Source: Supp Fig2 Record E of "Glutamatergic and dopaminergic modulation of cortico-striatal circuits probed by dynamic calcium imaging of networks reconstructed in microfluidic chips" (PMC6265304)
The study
The authors grow embryonic (E14) C57BL6N mouse cortical and striatal neurons in separate chambers of a microfluidic chip. Cortical axons reach the striatal neurons through one-way microchannels. They image calcium activity across the network and test drugs acting on glutamate and dopamine receptors.

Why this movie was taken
It belongs to the glutamate receptor antagonist tests. Neurons at about 19 days in vitro are loaded with the calcium dye Fluo4-AM (brighter when calcium rises) and filmed at 5X by epifluorescence, one frame every 500 ms according to the methods. The frames look false-coloured, from dark blue through purple to bright. Cortical neurons receive bicuculline, 4-AP and nimodipine; the striatal chamber then receives a test compound. The text cites Records D and E for the GluN2A antagonist TCN201 (10 µM). E is probably the recording with the drug, but this is not stated, nor is which chamber the small crop shows. No scale bar or clock is visible in the frames supplied.

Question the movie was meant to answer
What is the calcium activity of the neurons like over time under this condition, and how is it coordinated between cells?

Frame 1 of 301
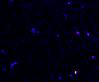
This network joins two neuron populations: glutamatergic cortical cells send axons through one-way microchannels onto striatal neurons, which in other preparations are mostly GABAergic projection neurons with a hyperpolarised rest that fire only when many excitatory inputs arrive together. On the cortical side, bicuculline lifts GABA-A inhibition and 4-AP blocks potassium channels, prolonging spikes and boosting release, so cortical cells should fire in bursts; nimodipine closes L-type calcium channels, limiting that route of calcium entry. In a striatal cell, released glutamate would open AMPA receptors, and the depolarisation would relieve magnesium block of NMDA receptors, letting calcium in alongside voltage-gated channels. TCN201, if this is the drug recording, dampens the GluN2A-containing NMDA receptors, testing how much they contribute to the response and its synchrony.

At this moment most of the population appears to be at low calcium: roughly a dozen scattered, soma-sized spots carry weak Fluo4 signal, and the space between them, where neurites would run, is nearly dark. One cell is far brighter than its neighbours. It could be mid-transient, heavily loaded with dye, or an unhealthy cell with persistently high calcium; one frame cannot separate these. The network is therefore probably between shared events, but whether these cells rise together remains to be seen.

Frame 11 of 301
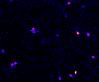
The network has just fired a shared event: calcium jumps in most of the visible somata between frames 8 and 9, within one 500 ms step if the stated rate holds, after several quiet frames. Such near-simultaneous onset fits a volley of excitatory input arriving across the population, probably a disinhibited cortical burst, with calcium entering through NMDA receptors and voltage-gated channels as cells depolarise. L-type channels could contribute if these are striatal cells, because nimodipine was given to the cortical side. Most recruitment is too fast to order here, but the far-left cell is only about half risen at frame 9 and peaks at frame 10.

By frame 11 calcium is falling but still above rest, and unevenly: the mid-left cell and one of the neighbouring pair on the right have dimmed clearly, while the other, which peaked at frame 10, stays higher. A fast rise and slower decline is expected when influx is brief and pumps, exchangers and dye buffering set the recovery. The unequal responses argue against a lamp flicker.

The brightest cell barely changes throughout, so a transient now looks unlikely; persistently high calcium or heavy dye loading fits better, though display saturation could hide a response.

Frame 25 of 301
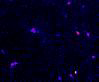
The network recovers fully enough to fire again: calcium drains from the responding somata, then rises together in many of them between frames 24 and 25 and peaks at frame 26. The onsets are 16 frames apart, 8 s at the stated rate. The mid-left cell dims fastest after the first event, and all the main responders are close to rest by about frame 16. The left cell of the right-hand pair falls a little more slowly, probably from a larger calcium load, longer firing or slower extrusion.

The same cells joining twice supports a common synaptic drive rather than independent firing. The pause probably reflects cortical recovery from vesicle depletion and slower cellular adaptation such as afterhyperpolarisation; in other bicuculline-treated cortical cultures, synaptic depression and cellular adaptation together were inferred to space the bursts (PMC3795681). The faint rise between somata could be neurites or out-of-focus light.

The brightest cell again takes no visible part. If TCN201 is present, GluN2A block has not abolished shared events, but this recording alone cannot show whether it reduced them.

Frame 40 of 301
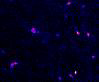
The network completes its second calcium event and starts a third, so the activity begins to look rhythmic. Calcium climbs further after frame 25 in the uppermost cell, the lower-left cluster and both cells of the right-hand pair, peaking at frame 26 and already falling at 27. This suggests the drive lasts beyond the first frame, perhaps as a train of spikes whose calcium summates, although an onset partway through a frame would look similar. The mid-left cell is near rest by about frame 32, while the left cell of the pair falls more slowly through frames 28 to 30 and then joins it.

These cells then rise together between frames 39 and 40, 15 frames after the previous onset (7.5 s), close to the first interval. A common burst generator with a refractory period would explain this, probably the disinhibited cortical network.

Recruitment is uneven at this first frame of the event: the right cell of the pair is already near the height of its last peak, whereas the far-left cell has not yet risen. Because the far-left cell also reached its peak a frame after most others in the first event, it may be late again rather than silent.

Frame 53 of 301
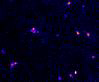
The network clears its third calcium load and fires a fourth shared event, strengthening the case for a rhythmic common drive. The mid-left cell and lower-left cluster are near rest by about frame 48, while the left cell of the right-hand pair, highest around frame 41, declines more slowly than its neighbour. Calcium starts up again at frame 52 and is near its peak at 53 in these cells, the uppermost cell and the dimmer neighbour of the brightest cell. The four onsets average about 14 frames apart, or roughly 7 s at the stated rate.

Slow- and fast-clearing cells restart together, so each cell's own calcium recovery probably does not set the rhythm; recovery of the upstream bursting circuit, likely cortical, is a better candidate.

The far-left cell reaches its full height at frames 41 to 42, so its absence at frame 40 reflected a later rise rather than failed recruitment. The brightest cell shows no sharp transient, but its signal steps up slightly after frame 40 and stays there, which could be a slow calcium rise masked by display saturation.

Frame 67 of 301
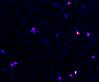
The network completes a fourth calcium event and fires a fifth, again with many somata rising together, between frames 62 and 65. This onset comes 9 to 14 frames after the last (about 4.5 to 7 s at the stated rate), whereas the first interval was at least 14. The rhythm may be quickening slightly, as if the upstream, probably cortical, circuit were recovering excitability sooner, but sampling is too coarse to be sure.

Recovery keeps its cell-specific order. The mid-left cell is low by frame 60 and dimming again by 67, while the left cell of the right-hand pair fades until about frame 62, then stays bright at 67 as its neighbour falls. Such repeatable differences point to stable properties of each cell, such as calcium load, extrusion or dye content.

The faint far-left cell seems to brighten after the others again, as around frames 40 to 42. Weaker or later input could explain this, though compression might delay so dim a signal.

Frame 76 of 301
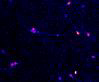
The network empties its fifth calcium load and fires a sixth shared event. The mid-left cell sits near rest from about frame 71 through 75, while the left cell of the right-hand pair is still fading around frame 72. Both then jump between frames 75 and 76, together with the uppermost cell, the lower-left cluster and the brightest cell's dimmer neighbour. This onset, within one 500 ms step at the stated rate, again favours a fast shared synaptic volley over a slow calcium wave.

The quickening is now better supported: the last three intervals are 12 frames each (6 s), against about 15 to 16 for the first two. The upstream circuit, probably cortical, may be recovering excitability sooner, perhaps as drug action settles or extracellular potassium builds up, but six events are few.

The cell near the right edge rises with the others in this same step. The far-left cell remains faint at frame 76, consistent with its earlier late rises, so recruitment is nearly complete but not quite simultaneous.

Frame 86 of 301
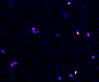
The network fires a seventh shared event only 8 frames after the sixth (4 s at the stated rate), the shortest interval so far. Calcium drains from the mid-left cell, lower-left cluster and uppermost cell until frame 83, then jumps in all of them, and in the right-hand pair and right-edge cell, by frame 84. The quickening now looks clearer, though one early burst need not mark a lasting trend.

The mid-left and uppermost cells reach levels similar to frame 76 despite the shorter pause, so transmitter release and these cells' excitability had probably recovered well by then, although compression and display saturation limit that comparison. The mid-left cell is dimming again by frame 86, so its fast clearance persists.

The far-left cell is less than half risen at frame 84 and at full height at 85, repeating its delay of about one frame. The right-edge cell is almost as dim yet rises on time, so faintness alone does not explain the lag; later input or slower calcium build-up are better candidates, with compression still possible.

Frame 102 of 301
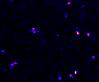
The network stays quiet longer than after any recent event, then fires an eighth shared event between frames 99 and 100. The gap is 16 frames (8 s at the stated rate), twice the previous one, so my earlier suggestion of a lasting quickening no longer holds. A short interval followed by a long one fits a burst generator that fired before full recovery and then needed longer, probably through deeper vesicle depletion or afterhyperpolarisation in cortical cells; chance variation could do the same.

The pause exposes each cell's clearance. The mid-left cell and the brightest cell's neighbour are low by about frame 91, while the uppermost and right-edge cells keep a fading tail towards frame 99. All then rise again, to levels broadly like those of the previous event. The longer rest brings no obvious extra calcium, so the responses had probably already recovered after the shorter pause. The far-left cell is about a third risen at frame 100 and higher at 101, so it again follows the others.

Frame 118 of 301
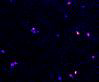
The network clears its eighth calcium load and fires a ninth shared event between frames 115 and 116, again 16 frames after the last onset (8 s at the stated rate). A second long gap weakens my idea that the previous one was a one-off rebound from an early burst; the cycle now looks closer to its original pace. Slow drift or chance variation in the upstream, probably cortical, generator could explain this.

Clearance again differs by cell. The mid-left cell is near rest by frame 107, while the left cell of the right-hand pair is still at two-thirds of its peak at frame 103, dims sharply by 105 and reaches rest by about 109 to 112. Both rise again with the uppermost, lower-left, far-left and right-edge cells, and at frame 118 they stand at levels broadly like frame 102, so recruitment shows no obvious run-down.

The faint cell below the uppermost one shows no matching rise and looks dimmer than at frame 102. It may receive weaker input or not be spiking, though compression makes so dim a signal unreliable.

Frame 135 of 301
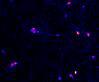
The network clears its ninth calcium load and fires a tenth shared event between frames 134 and 135, 19 frames after the last (9.5 s at the stated rate), the longest interval so far. The last three intervals average 17 frames, so the rhythm now seems a little slower than at the start. The upstream, probably cortical, generator may need longer to recover between bursts, though drift or chance remains possible.

The mid-left cell is low by frame 124, and the right-hand pair settles by about 125 at a clearly visible level that then stays flat. A steady plateau fits heavier dye loading or higher resting calcium in those two cells better than unfinished clearance.

Frame 135 catches the event early: the fast mid-left cell and lower-left cluster exceed frame 118, while the far-left cell has barely risen, consistent with its earlier lags. The faint cell below the uppermost one brightens in this single frame, but much of the field is redrawn at the same moment, so this is weak evidence that it joined.

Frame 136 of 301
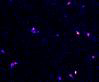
The network is passing through the peak of its tenth event, and within one 500 ms step at the stated rate its cells are already in different phases. The mid-left cell and the lower-left cluster have stopped rising and dim slightly, and the uppermost cell and right cell of the right-hand pair have also passed their highest level. The left cell of the pair is still gaining calcium, as expected of a cell that fires longer or extrudes more slowly. The far-left cell clearly brightens, from about a third of its height to its full height.

This delay in the far-left cell repeats its earlier lags and probably reflects weaker or later synaptic input, or slower calcium build-up. The faint signals are redrawn across the whole field in this frame, so a late compression update could contribute. The right-edge cell, by contrast, had already risen most of the way at frame 135, which argues against a delay shared by every dim cell.

The faint cell below the uppermost one fades again, so its frame 135 brightening remains weak evidence that it joined the event.

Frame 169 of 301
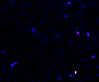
The network clears its tenth calcium load and fires two more shared events, then returns close to rest. Calcium jumps at frame 147 and again at 159 to 160 in the mid-left, lower-left, uppermost and right-hand pair cells; the mid-left cell is low at 141, near rest again by 155, and back near rest by 167.

Both intervals are 12 frames (6 s at the stated rate), so the slowing I suggested at frame 135 has not lasted. The upstream, probably cortical, generator seems to fluctuate around its early pace, perhaps with variable vesicle and membrane recovery, rather than run down.

The mid-left cell is weaker at 163 than at 147 only because 163 falls three frames after the peak; at 160 it is at least as bright as in the event before. The far-left cell is still dim at 147 but reaches a normal peak at 149 and again at 161, so its input is probably late or its calcium slow to build rather than weak. The faint cell below the uppermost one flickers without relation to these events, which suggests it does not follow the shared drive, although compression makes this tentative.

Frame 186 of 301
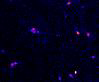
The network goes through its longest silence so far, then fires a thirteenth shared event between frames 185 and 186. This onset comes 27 frames after the last (13.5 s at the stated rate). All the responding cells stay quiet together, and no group of them fires alone during the pause, which supports dependence on a shared upstream drive, probably cortical bursts.

Calcium in the mid-left cell and lower-left cluster is flat at rest from about frame 172, well before the restart, so their own clearance did not set the delay. The generator may have needed longer to recover, or bursts may have failed to start or reach these cells; chance is also possible. My description of a rhythm fluctuating around its early pace now looks too regular. In other bicuculline-treated cortical cultures, bursts are likewise irregular, as if their timing were random after a refractory period (PMC3795681).

The mid-left, uppermost and right-hand pair cells rise strongly, so the pause did not reflect lost responsiveness. The far-left cell has barely risen, as in earlier early phases, while the faint cell below the uppermost one again does not join.

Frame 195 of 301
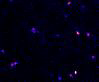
The network fires a fourteenth shared event 6 frames after the thirteenth (3 s at the stated rate), so its longest silence is followed by its shortest interval. Calcium falls in the mid-left and uppermost cells through frame 191, then rises in both at 192 and 193. A well-rested generator, with replenished vesicles and little afterhyperpolarisation, could fire two bursts close together, although chance grouping remains possible.

Between the two, at frame 190, calcium rises again in only some cells: the lower-left cluster, the left cell of the right-hand pair, the right-edge cell and the brightest cell's neighbour, while the mid-left, uppermost and right pair cells keep falling or hold. These cells are scattered, so a partial volley that reached only the better-driven neurons probably explains it, rather than one local cluster firing alone.

The long pause did not lead into slower bursting. The uppermost cell and the right cell of the pair look at least as bright at 193 as at 186, so the short gap did not visibly weaken recruitment there, whereas the mid-left cell is somewhat weaker. The left cell of the pair barely clears between events, as its slow recovery and the partial rise predict.

By frame 195 the mid-left cell is dimming, and the far-left cell is already past its peak at 194, a frame after most others.

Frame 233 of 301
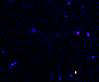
The network clears its fourteenth calcium load, rests, then fires a close pair of shared events. The fifteenth begins at frame 212, 20 frames after the last onset (10 s at the stated rate), and the sixteenth at 219, only 7 frames later (3.5 s). Between them calcium in the mid-left cell falls almost to rest by frame 218, while the lower-left cluster still holds about 40% of its rise when the second volley arrives, so calcium from the two bursts overlaps in the slower cells.

The network has again paired two bursts after a longer rest, as with the thirteenth and fourteenth. A recovered generator firing doublets, then becoming refractory, would explain this, though two cases are few.

By frame 227 the responding cells have dimmed together, and by 233 they are at rest. The mid-left cell is weaker in the second event of the pair than the first, while the uppermost and right-hand pair cells are about as bright in both.

The brightest cell now shows a change of its own: its spot swells from frame 213, stays larger through both events and shrinks back by about 233. This is probably a slow calcium rise that display saturation hides at its centre, driven by the same bursts but cleared over many seconds; blur from its neighbour seems less likely, because the neighbour's own events are no larger than before.

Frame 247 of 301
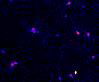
The network fires two more shared events, with calcium jumping in the mid-left, lower-left, uppermost and right-hand pair cells at frame 234 and again at 247. These onsets are 13 frames apart (6.5 s at the stated rate), within the early range. After the first, calcium only declines until 246. The rest before frame 234 was an ordinary one (15 frames), so a single burst here does not test whether long rests favour doublets; it does show the generator, probably cortical, returning to single bursts.

Clearance starts steeply in the mid-left and right pair cells, down to about a third of their peak by frame 238, while the lower-left cluster and left cell of the pair fade more gradually. The uppermost cell also falls faster than those two, then keeps a lingering tail.

The brightest cell's spot swells again after frame 234 and has not shrunk back when the next event starts, which supports a slow, partly hidden response.

The uppermost and mid-left cells look weaker at 247 than at 235, but 247 may precede their peak, so this is not evidence of run-down.

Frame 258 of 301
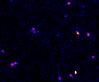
The network passes the peak of its last event and fires again between frames 255 and 256, 9 frames after the previous onset (4.5 s at the stated rate). The upstream generator, probably cortical, is again on the short side of its range and has not visibly run down.

After both events the cells leave their peaks at different times. The mid-left cell is already dimming by 249 and 258, while the left cell of the right-hand pair holds close to its peak at both frames. Longer firing or slower extrusion, letting calcium summate, could explain this. That cell has nevertheless faded to near rest by 254, so it can clear within about 7 frames. The far-left cell again brightens late, peaking at 249 and 258.

The mid-left cell's peak at 248 is hardly above its level at 247 and stays below that of the event before, and 257 is no higher, so its responses have become weaker. The left cell of the pair is as bright at 258 as in the previous event, which argues against a general decline; the change probably belongs to that cell, through dye loss, weaker input or fewer spikes.

The brightest cell's spot stays swollen between these two closely spaced events.

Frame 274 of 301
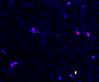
The network clears its last calcium load, rests, then begins another shared event between frames 273 and 274, 18 frames after the previous onset (9 s at the stated rate). A short interval is again followed by a longer one, which fits an upstream generator, probably cortical, needing more recovery after an early burst. However, close bursts have not always been followed by a long pause, so chance remains possible.

Clearance keeps its cell-specific order. The mid-left cell is near rest by frame 263, while the left cell of the right-hand pair starts from a strong peak and fades until about 266 and the lower-left cluster until about 268.

At 274 the mid-left cell, lower-left cluster, right cell of the pair and uppermost cell are half or more of the way up, but the left cell of the pair is far below its frame 258 level and the far-left cell gains little. This is probably an early phase, although weaker drive is possible. The field is redrawn here, making the faintest cells' brightening unreliable.

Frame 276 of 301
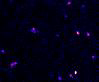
The network carries its latest shared event to its peak, confirming that frame 274 caught an early phase rather than a weak response. Within one 500 ms step at the stated rate, calcium climbs further in the left cell of the right-hand pair, the lower-left cluster and the uppermost cell. The left cell of the pair stays high at 276, so depolarisation and calcium entry probably continue beyond the first volley, as a spike train would allow.

Peak times again differ. The mid-left cell has levelled off or begun to dim by 276, and the uppermost cell drops back after a sharp rise at 275, though compression noise around it makes that height unreliable. The far-left cell, faint at 274, brightens at 275 and remains bright, so its lag here is only about a frame or two, consistent with later input or slower calcium build-up.

The faint cell below the uppermost one fades as the others rise, again giving no sign that it follows the shared drive.

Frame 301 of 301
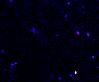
The network clears its previous calcium load and fires one more shared event at frames 285 to 286, 11 frames after the last onset (5.5 s at the stated rate). The mid-left cell is already low by frame 280 and the left cell of the right-hand pair by 283. Both then rise with the uppermost, lower-left and far-left cells; the left cell of the pair peaks at about 287, slightly below its level in the event before. By 297 to 301 calcium is low together in all of them, a pause too short to suggest that bursting has stopped.

Over about 150 s, 21 shared events average roughly 7 s apart, at irregular intervals of 3 to 13.5 s. Their frequency does not run down. Response size falls modestly in some cells, by about a quarter in the mid-left cell and a fifth in the left cell of the pair, but not in the right cell of the pair. One variable upstream generator, probably cortical, would explain this, with each cell's input and calcium handling shaping its response. The faint cell below the uppermost one never follows the events, while the brightest cell, largely saturated, appears to respond slowly and grows brighter in the second half.

If TCN201 is present, remaining NMDA, AMPA and voltage-gated routes probably sustain these events; in other work TCN201 strongly blocked NMDA currents in cortical neurons after 15 to 18 days in culture (PMC3384000), but this recording does not mark when or whether it was added.

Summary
Glutamatergic cortical neurons drive striatal neurons through one-way axons. Bicuculline and 4-AP favour cortical bursting, and bursts reaching the imaged cells probably open AMPA and NMDA receptors and voltage-gated channels, raising calcium. The sparse, well-separated somata resemble the sparser, probably striatal chamber of the paper's whole-chip recording (Record A), so these cells are probably striatal. In closely related chips, the same drug cocktail on the cortical side gave matching rhythms in cortical and striatal cells at about 0.23 Hz (PMC6072786).

The population starts near rest (frame 1). Calcium first jumps together in most visible somata between frames 8 and 9 (about 4 s at the stated rate), then drains over several seconds. There are 21 shared events, the last at frames 285 to 286 (about 142 s), averaging 7 s apart (0.14 Hz). The pace is irregular: intervals range from 3 s (frames 186 to 192) to 13.5 s (159 to 186). Cells rise nearly together but clear calcium at different speeds. The event rate does not run down. Response size falls by about a quarter in the mid-left cell and a fifth in the left cell of the right-hand pair, but not in the right cell. Calcium is low again at frame 301 (150 s). The brightest cell, largely saturated, swells slowly after late events and is brighter in the second half.

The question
The neurons show repeated, irregular calcium events shared by most visible cells, separated by rests in which the responders stay quiet together. Frames 8 to 9, 75 to 76 and 185 to 186 show joint onset within one frame, against rest at 1, 233 and 301. The long silence before frame 186 supports a common drive. One partial rise, at frame 190, involved only some of the cells.

The movie answers partly. It shows timing and coordination well, but the 500 ms rate and compression limit recruitment order and amplitude. Record D shows the same cells, with shared events about every 12 frames early and 14 frames late, close to the 14 frames here. If frame rates match, the condition in E did not clearly change the pace. Which recording holds the drug is not stated, so the effect of TCN201 cannot be judged. The frames also cannot show where the bursts arise.

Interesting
1. The intervals vary widely, and here short and long ones tend to alternate (27, 6, 20 and 7 frames around frames 159 to 219). Burst timing may depend on vesicle recovery or cellular adaptation; both were inferred in other bicuculline-treated cortical cultures (PMC3795681). The variability is clear. The alternation is weak evidence, because Record D does not show it. Test: longer recordings of both chambers, correlating successive intervals, then altering release probability or potassium-channel function.

2. Calcium falls by half in about 1 s in the mid-left cell but in about 2 s in the left cell of the right-hand pair, event after event, while that cell's right-hand neighbour is as fast as the mid-left cell. This could reflect cell type, spike number, extrusion or dye load. I am fairly confident of the difference, not the cause. Test: patch-clamp during imaging, ratiometric dye, then DARPP-32 or interneuron staining.

3. The far-left cell reaches half its rise about one frame (0.5 s) after the main responders in most events (frames 40 to 41, 84 to 85, 135 to 136). It still reaches a normal peak, and cells about as dim are mostly on time, so late input or slow calcium build-up is more likely than weak input. Confidence is moderate, because compression may still delay faint signals. Test: uncompressed imaging at 50 Hz or faster, with paired recordings and cortical stimulation.

